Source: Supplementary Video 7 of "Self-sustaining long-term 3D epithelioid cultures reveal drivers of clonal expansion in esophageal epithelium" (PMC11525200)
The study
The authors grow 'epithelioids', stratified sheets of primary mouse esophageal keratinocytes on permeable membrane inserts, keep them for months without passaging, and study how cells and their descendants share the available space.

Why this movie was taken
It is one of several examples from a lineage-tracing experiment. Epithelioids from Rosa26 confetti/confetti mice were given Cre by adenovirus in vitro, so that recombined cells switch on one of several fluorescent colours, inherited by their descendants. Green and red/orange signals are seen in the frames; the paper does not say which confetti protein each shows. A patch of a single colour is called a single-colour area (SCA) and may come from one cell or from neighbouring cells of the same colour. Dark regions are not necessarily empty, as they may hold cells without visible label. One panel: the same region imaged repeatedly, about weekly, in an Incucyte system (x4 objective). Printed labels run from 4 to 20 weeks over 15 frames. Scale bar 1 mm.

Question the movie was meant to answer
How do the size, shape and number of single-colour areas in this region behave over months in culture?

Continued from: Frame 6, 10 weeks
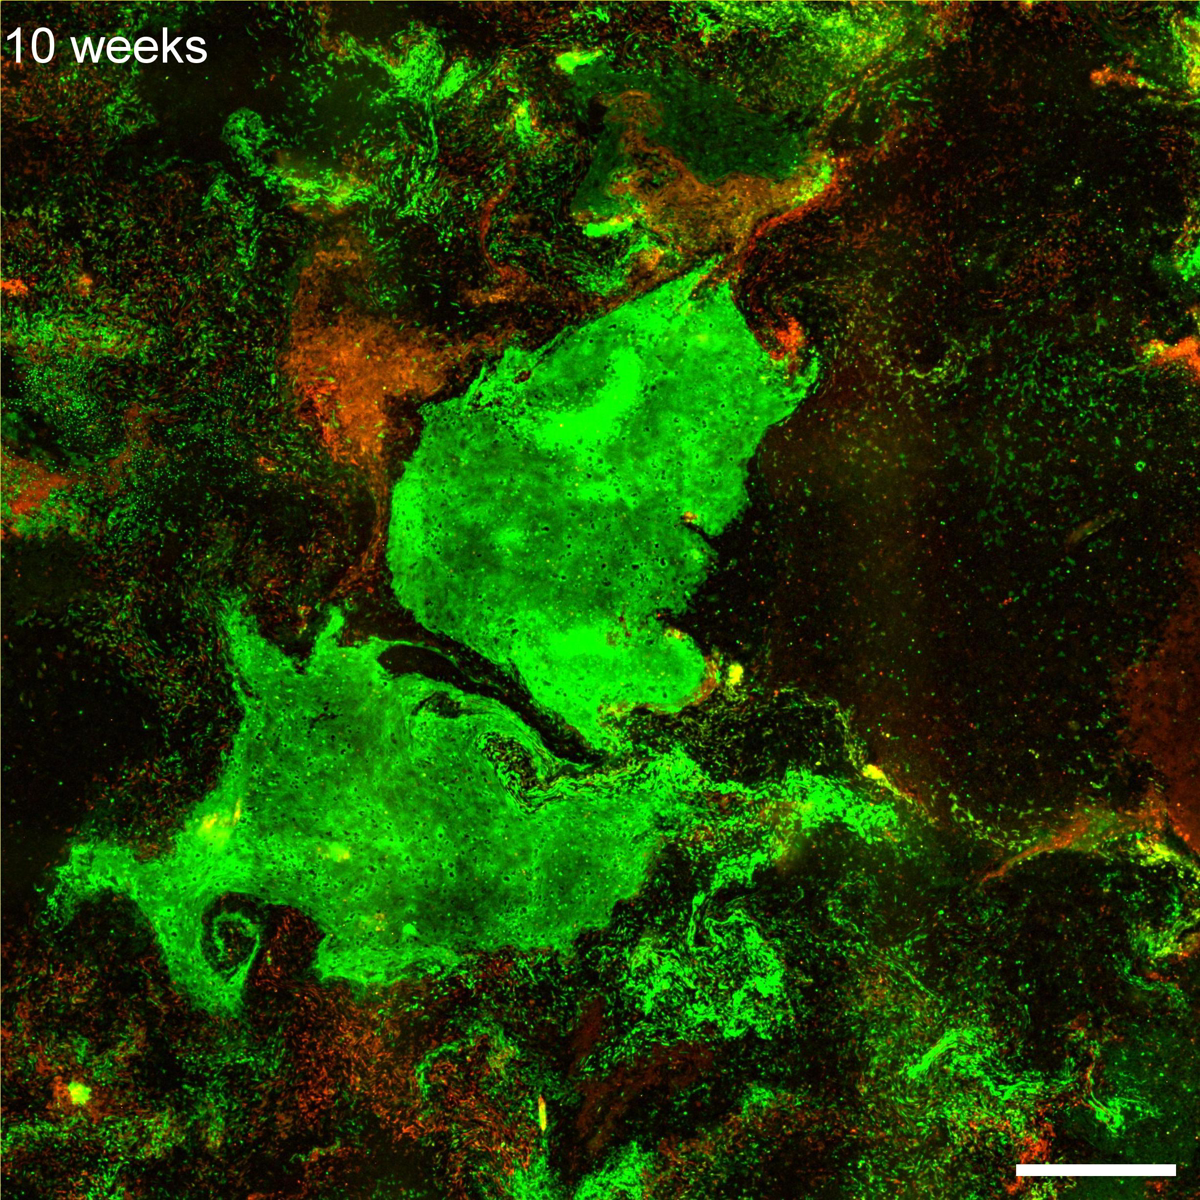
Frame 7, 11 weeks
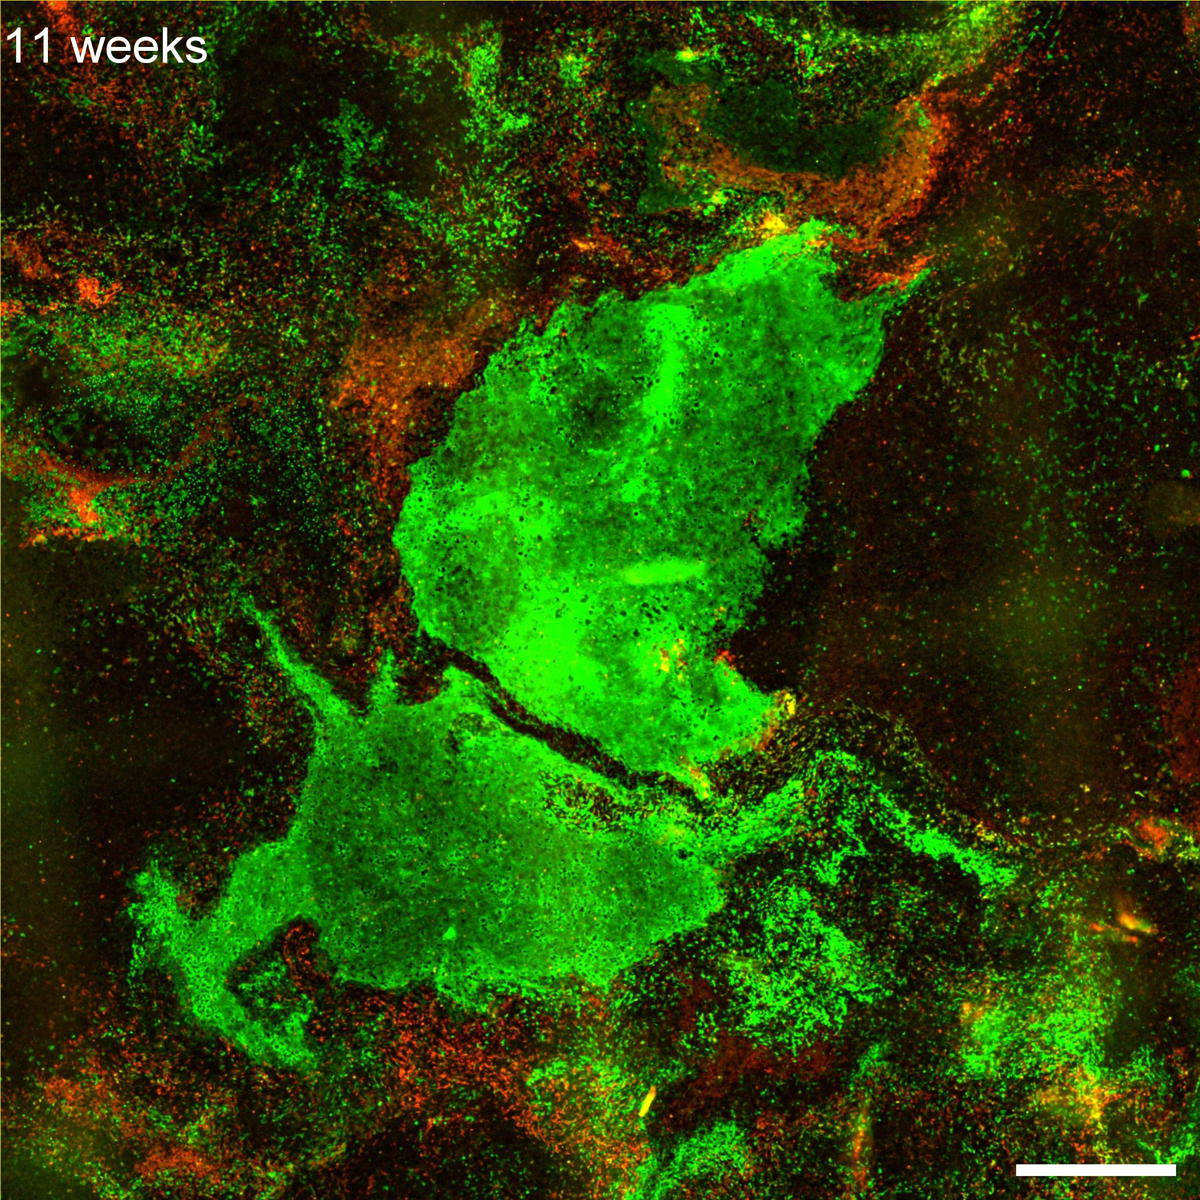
The central green-labelled lineage is still gaining ground, while the large patch mostly deforms, so neighbours sharing a label now have different fates. The central sheet has grown from about 2.7 by 3.1 mm to 3.3 by 3.6 mm, including a drawn-out spur. Its front presses the two-toned patch into an arc, and the red/orange patch alongside has narrowed and dimmed, which fits progressive displacement.

The large patch stays near 3.7 mm across. Its flank is more concave, one corner has been pulled into a thin spike, and its spiral has opened into an arm around mixed cells, probably through tissue flow. Structures below and to the left of the central sheet shifted by roughly 0.35 mm, but those above it by under 0.1 mm, so uneven flow probably accounts for part of this movement, besides any field offset.

The teardrop has closed and the strip has narrowed by about half. Red/orange-labelled specks now lie along it, so cells probably occupy at least part of it, although they could be overlying shed cells. The two green-labelled sheets have not fused.

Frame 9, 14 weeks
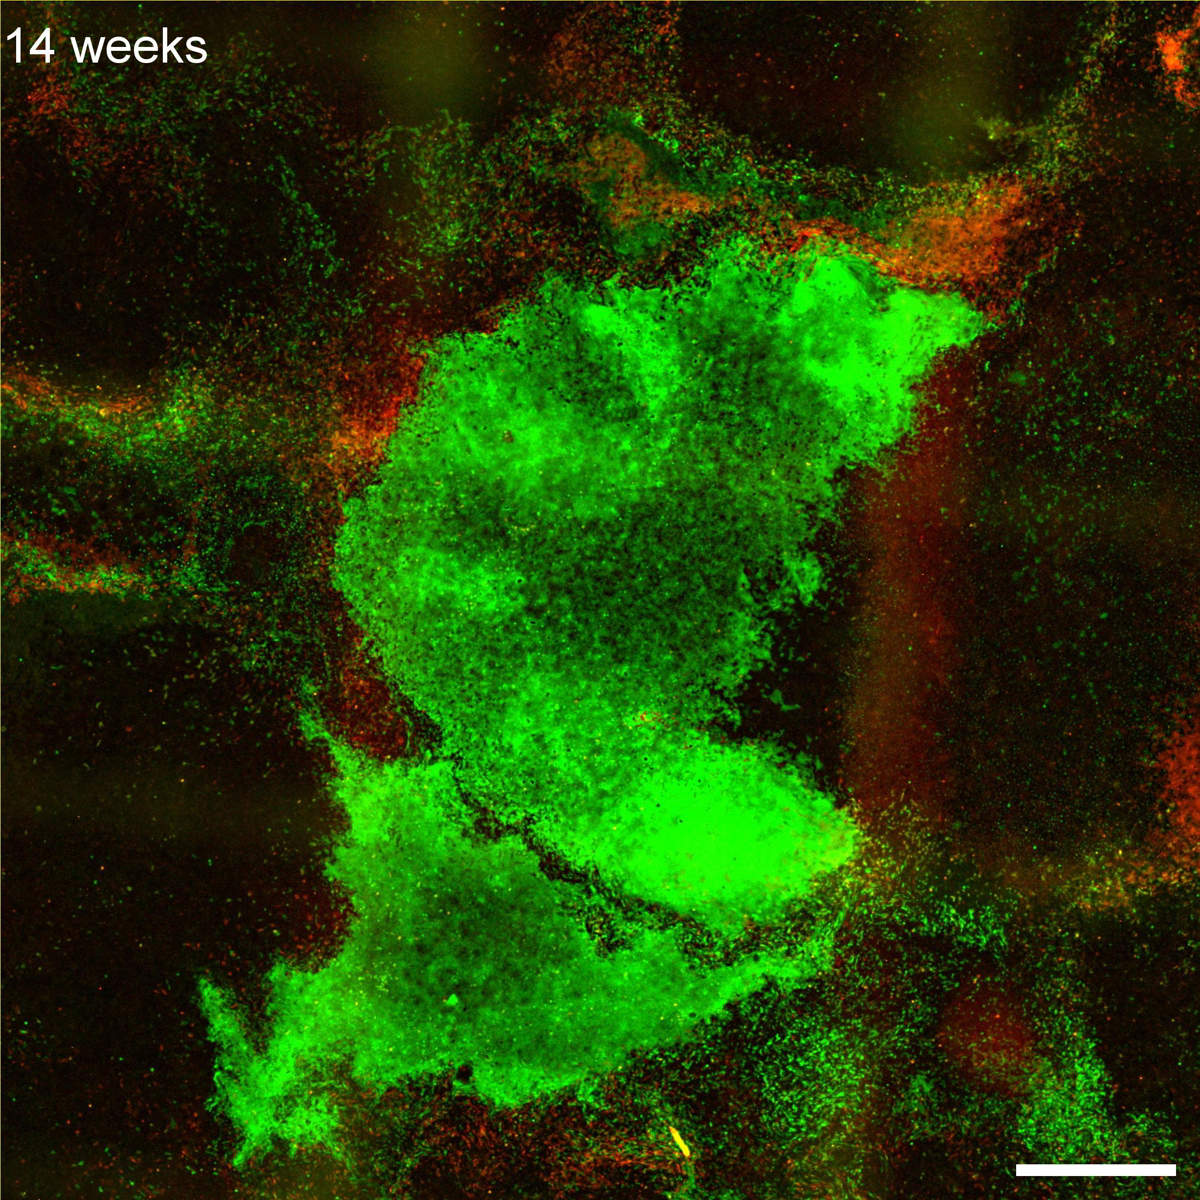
Lineage replacement continues, but the winning central lineage now spreads more slowly. Its sheet grew from about 3.3 by 3.6 mm to 4.1 by 4.4 mm in three weeks, roughly half the linear rate of the week before. It advanced on both sides of the dark bay without filling it, so whatever occupies the bay still resists. Its lower lobe turned very bright and blurred only in the last week, probably because cells are stratifying thickly or lifting there.

Weaker lineages keep losing ground: the adjacent red/orange patch is now a rim, the two-toned arc is flattened, and the mixed strands and red/orange cells bordering the large patch have thinned to specks. Displacement and shedding probably both contribute.

The large patch persists with little net gain. Its spikes shortened and its hook largely filled with labelled cells. The strip has narrowed and become speckled, and at its upper end the two green-labelled sheets nearly touch, so a later merger would make one SCA from two patches.

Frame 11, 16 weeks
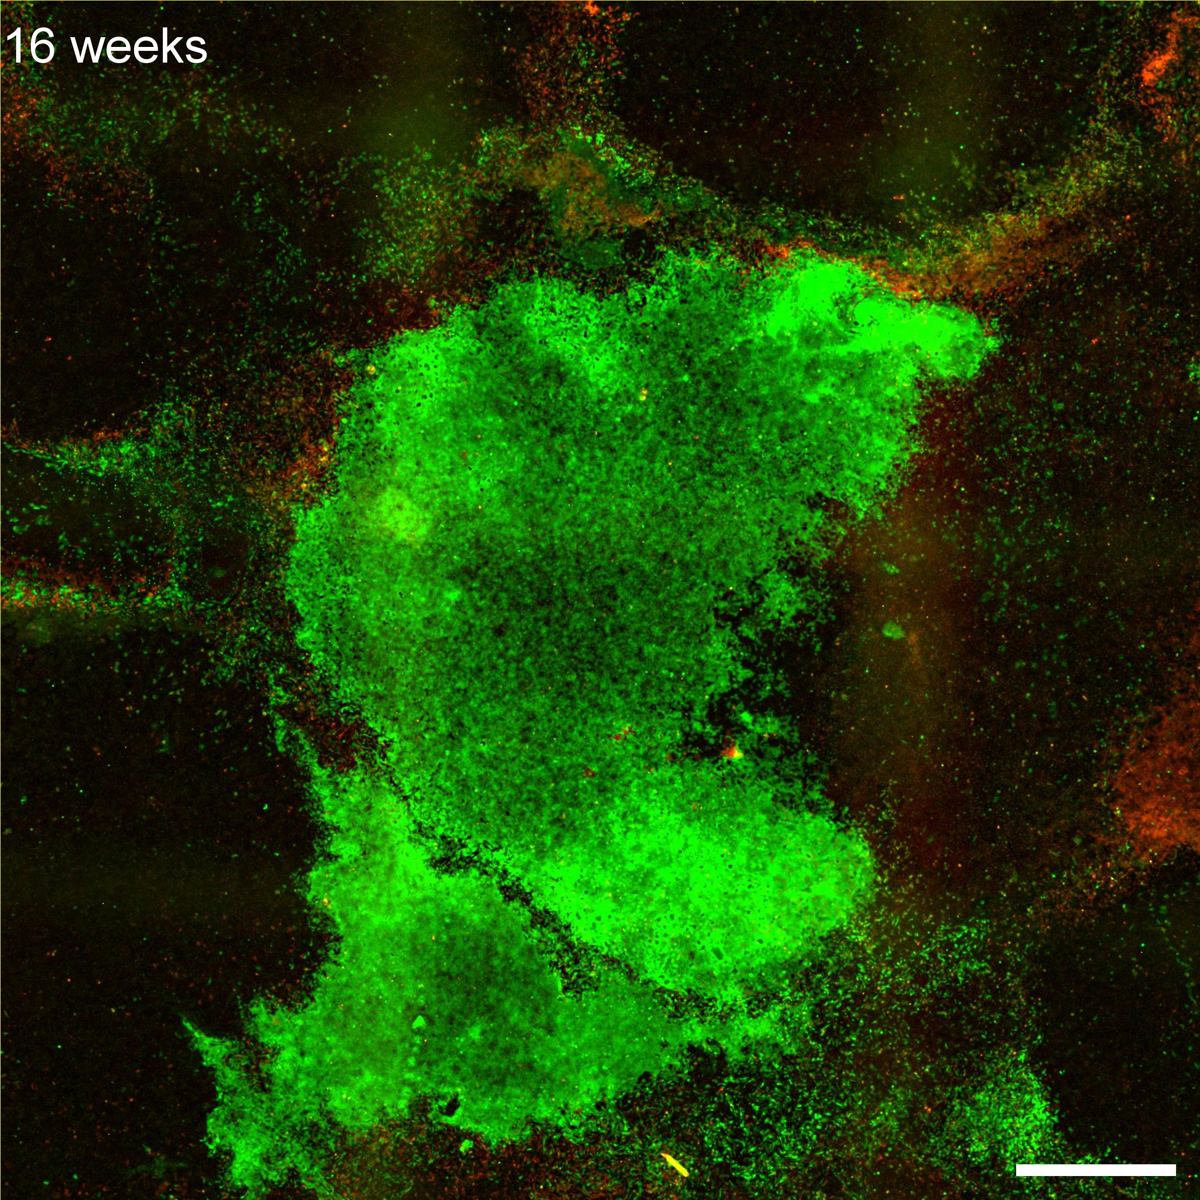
The winning central lineage is still replacing its neighbours, at about the same modest pace as before. Its sheet grew from about 4.1 by 4.4 mm to 4.4 by 4.8 mm, or from roughly 10 to 13 square mm. After allowing for field drift, it advanced around most of its outer margin, most at the lower lobe. The red/orange rim it faces has thinned toward specks, and the two-toned arc is narrower and dimmer.

The lower lobe lost its intense, blurred brightness within the first week yet remained continuous, then brightened partly again in the second. Its thick upper layers were therefore probably shed or settled and began to rebuild, while labelled progenitors stayed below.

At the dark bay the edge has loosened into detached clusters of labelled cells without a clear advance. They may be entering the bay or being cut off from the sheet.

The large patch still spans about 3.9 mm but gains no area. Labelled cells now nearly bridge the strip's lower end, but most of the boundary persists. At the far right a red/orange patch looks larger, perhaps expanding, though drift could bring more into view.

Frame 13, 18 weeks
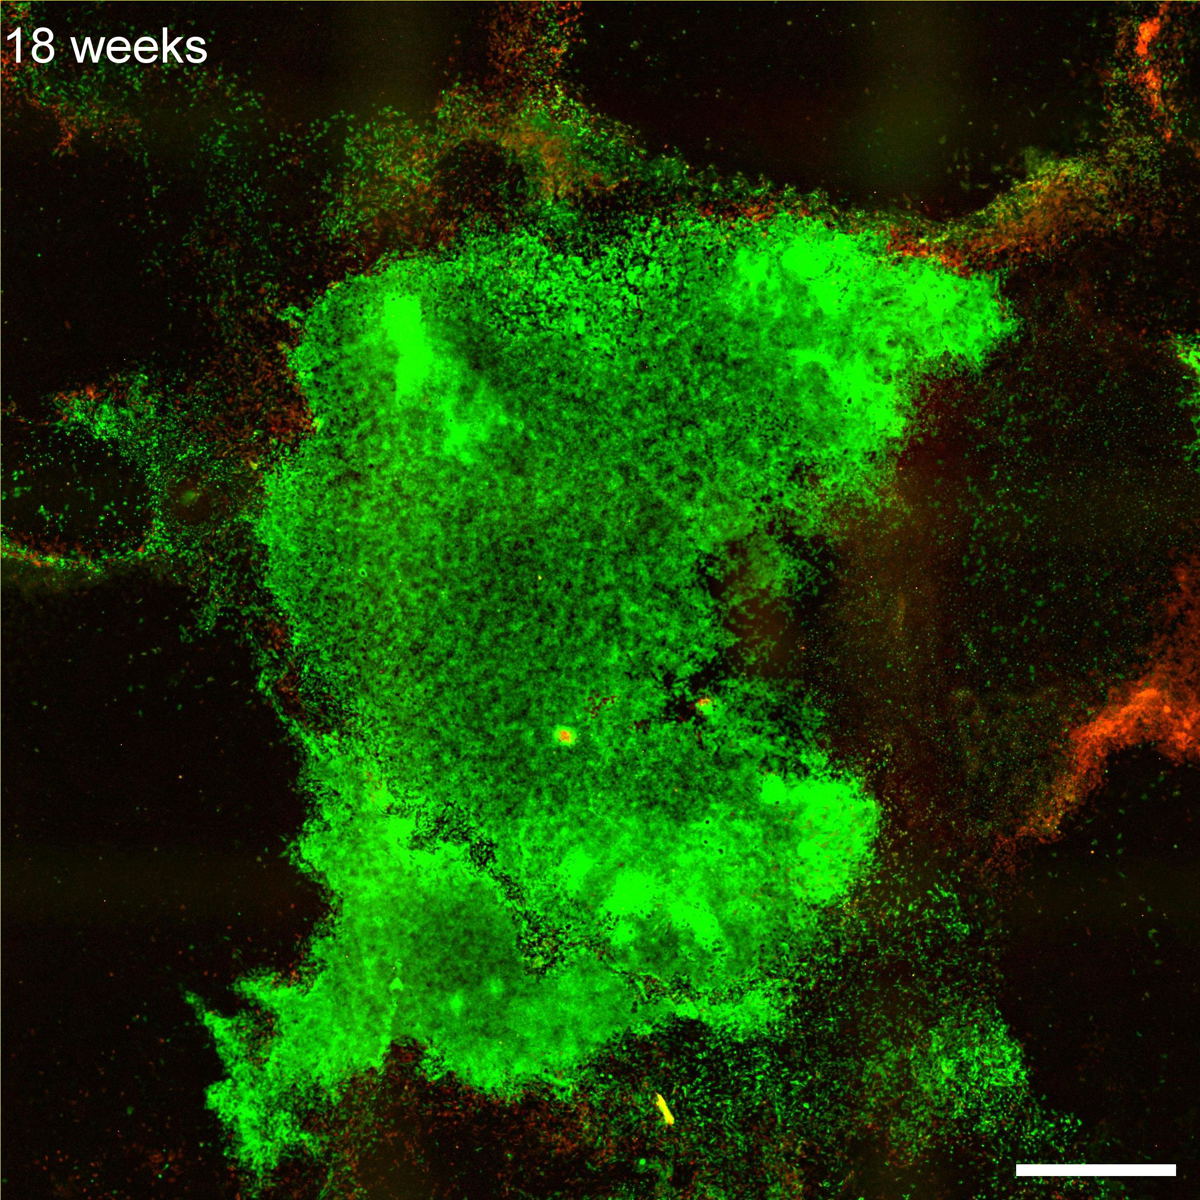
The central green-labelled sheet now gains while its same-label neighbour loses ground. The large patch shrank from about 4.5 to 3.7 square mm, partly where it faces the central sheet and partly along its other margins, so displacement and shedding without replacement may both contribute. Labelled cells of the two sheets touch across a short stretch at the upper end of the strip, but a dark, speckled seam continues along most of their border, so they have not clearly merged. The central sheet grew from about 4.4 by 4.8 mm to 4.8 by 4.9 mm, roughly 13 to 15 square mm, mostly in the first week and on several sides; its upward shift is shared by other structures and partly reflects field offset.

Labelled cells have filled much of the lower bay and reconnected with detached clusters, which favours entry into the bay over being cut off. Intense brightness rose again in the lower lobe at 17 weeks, then broke into smaller foci, while a new focus arose near the upper left, probably as thickened layers build and disperse locally.

At the far right, the red/orange patch has become a bright, sharp-edged arc around a dark domain whose edge advanced by about 0.5 mm, so compression now seems likelier than the simple expansion suggested at 16 weeks.

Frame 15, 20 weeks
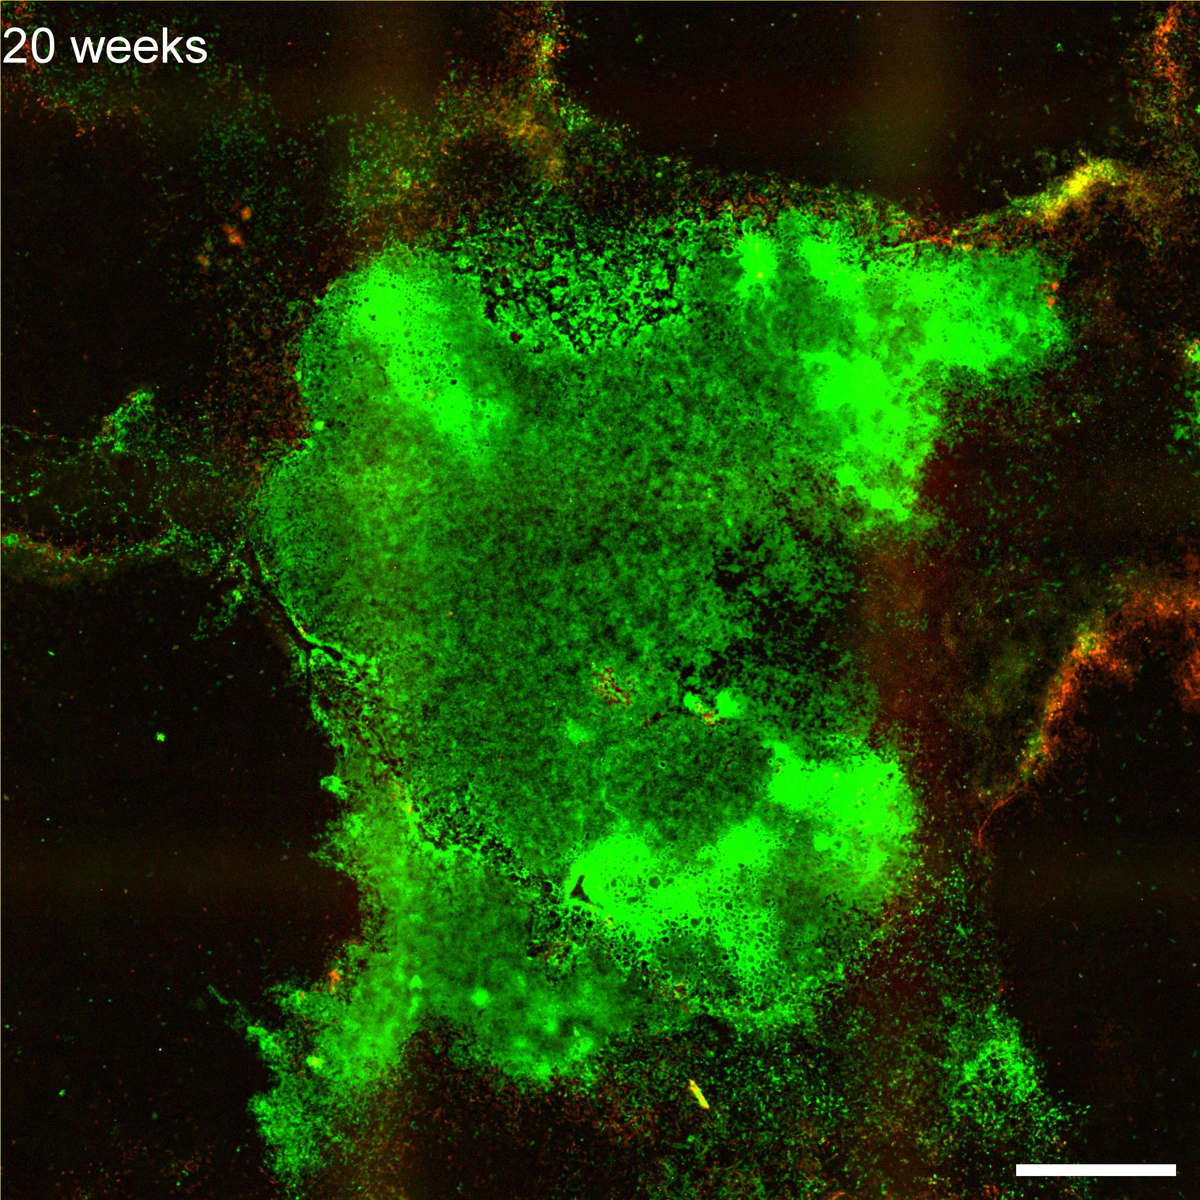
The central green-labelled lineage remains dominant, now partly by changing thickness and density rather than simply spreading. It widened from about 4.8 to 5.1 mm with little gain in height. Its upper right lobe advanced down past the bay mouth, while sparse labelled cells spread across the bay. Several thick, intensely bright areas enlarged, including the lower lobe, so piling there has resumed.

The sheet is also losing continuity: its upper margin has opened progressively into clumps with dark gaps. Labelled cells may be shedding or retracting there, or unlabelled cells may be intermingling.

The brief contact at the upper end of the strip did not become a merger: a speckled seam now runs farther up the flank. The large patch beyond it has dimmed and shrunk further, from about 3.7 to 3 square mm, although its blurred edge makes that area approximate. Unlabelled domains still squeeze other lineages: the far-right red/orange arc has narrowed.

Over 16 weeks, the fine mosaic has given way to few large domains, though same-label founders could have contributed to the winner.

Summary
Mouse esophageal keratinocytes probably maintain this sheet by basal division balanced against differentiation and shedding, so lineages compete for space. Cre labels are inherited and show which persist. At 4 weeks many small, ragged lineages were interspersed. By 8 weeks this mosaic had largely become domains: the large green-labelled patch reached about 3.2 mm, the central one 1.7 mm, and dark, probably unlabelled, domains squeezed other lineages into seams. Spiralling strands at 8 weeks and curled edges at 9–10 weeks show that cells also moved collectively.

The central sheet then won ground, from roughly 5 square mm at 10 weeks to 13 at 16 and 16 at 20. It gained fastest around 10–11 weeks, then about 1.1–1.4 square mm per week until 17 weeks, then less. The large patch deformed, held near 5 square mm until about 15 weeks, then shrank to about 3. Two-toned and red/orange lineages beside the central sheet dwindled. By 20 weeks the central sheet was about 5.1 mm wide, with thick bright areas and a loosened upper margin. Division, replacement and shedding were inferred, not seen.

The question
The movie answers this partly. Visible single-colour areas became fewer and more unequal in size: at one size and brightness cut-off, separate green-labelled areas fell from about 170 at 4 weeks to 68 at 8, 29 at 16 and 11 at 20. Most shrank into arcs, seams or specks, while a few grew from tenths of a millimetre to several millimetres. Winners began compact and smooth-edged, then became lobed and granular. Growth was not uniform or always lasting: the central area kept expanding while the neighbouring large one grew, stalled and then shrank, and a seam still separates them at 20 weeks.

Those counts depend on brightness and focus, and clonality remains unresolved. Same-label founders could have merged before 8 weeks, the 5-week frame was defocused, the field drifted, dark lineages are uncounted, and this is one region.

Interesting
1. Cells formed swirls at 8–10 weeks that were largely gone by 16. Collective flow might disperse some lineages while others spread coherently. I am fairly confident of the movement, less so of its role. Daily imaging with velocity mapping, with and without division or motility inhibitors, would separate flow from growth.

2. Neighbouring patches sharing a label kept most of their boundary from 10 to 20 weeks, despite brief contact at its upper end around 17–18 weeks, and one grew while the other eventually shrank. They may be distinct lineages differing in fitness, adhesion or local crowding. The opposite fates are clear; their cause is a guess. Sequencing both sides and mixing isolated cells would test heritable differences; EdU and junction staining would test local ones.

3. Bright areas appeared, broke up and re-formed: in the lower lobe they were strong at 14 weeks, weak at 15, strong at 17, broken up at 18 and strong again by 19–20, while the upper margin opened into clumps. Stratification and shedding may vary locally. Confidence is moderate, since reporter level or focus could contribute. Confocal sections with KRT14 and KRT4 staining, plus collection of shed cells, would test this.

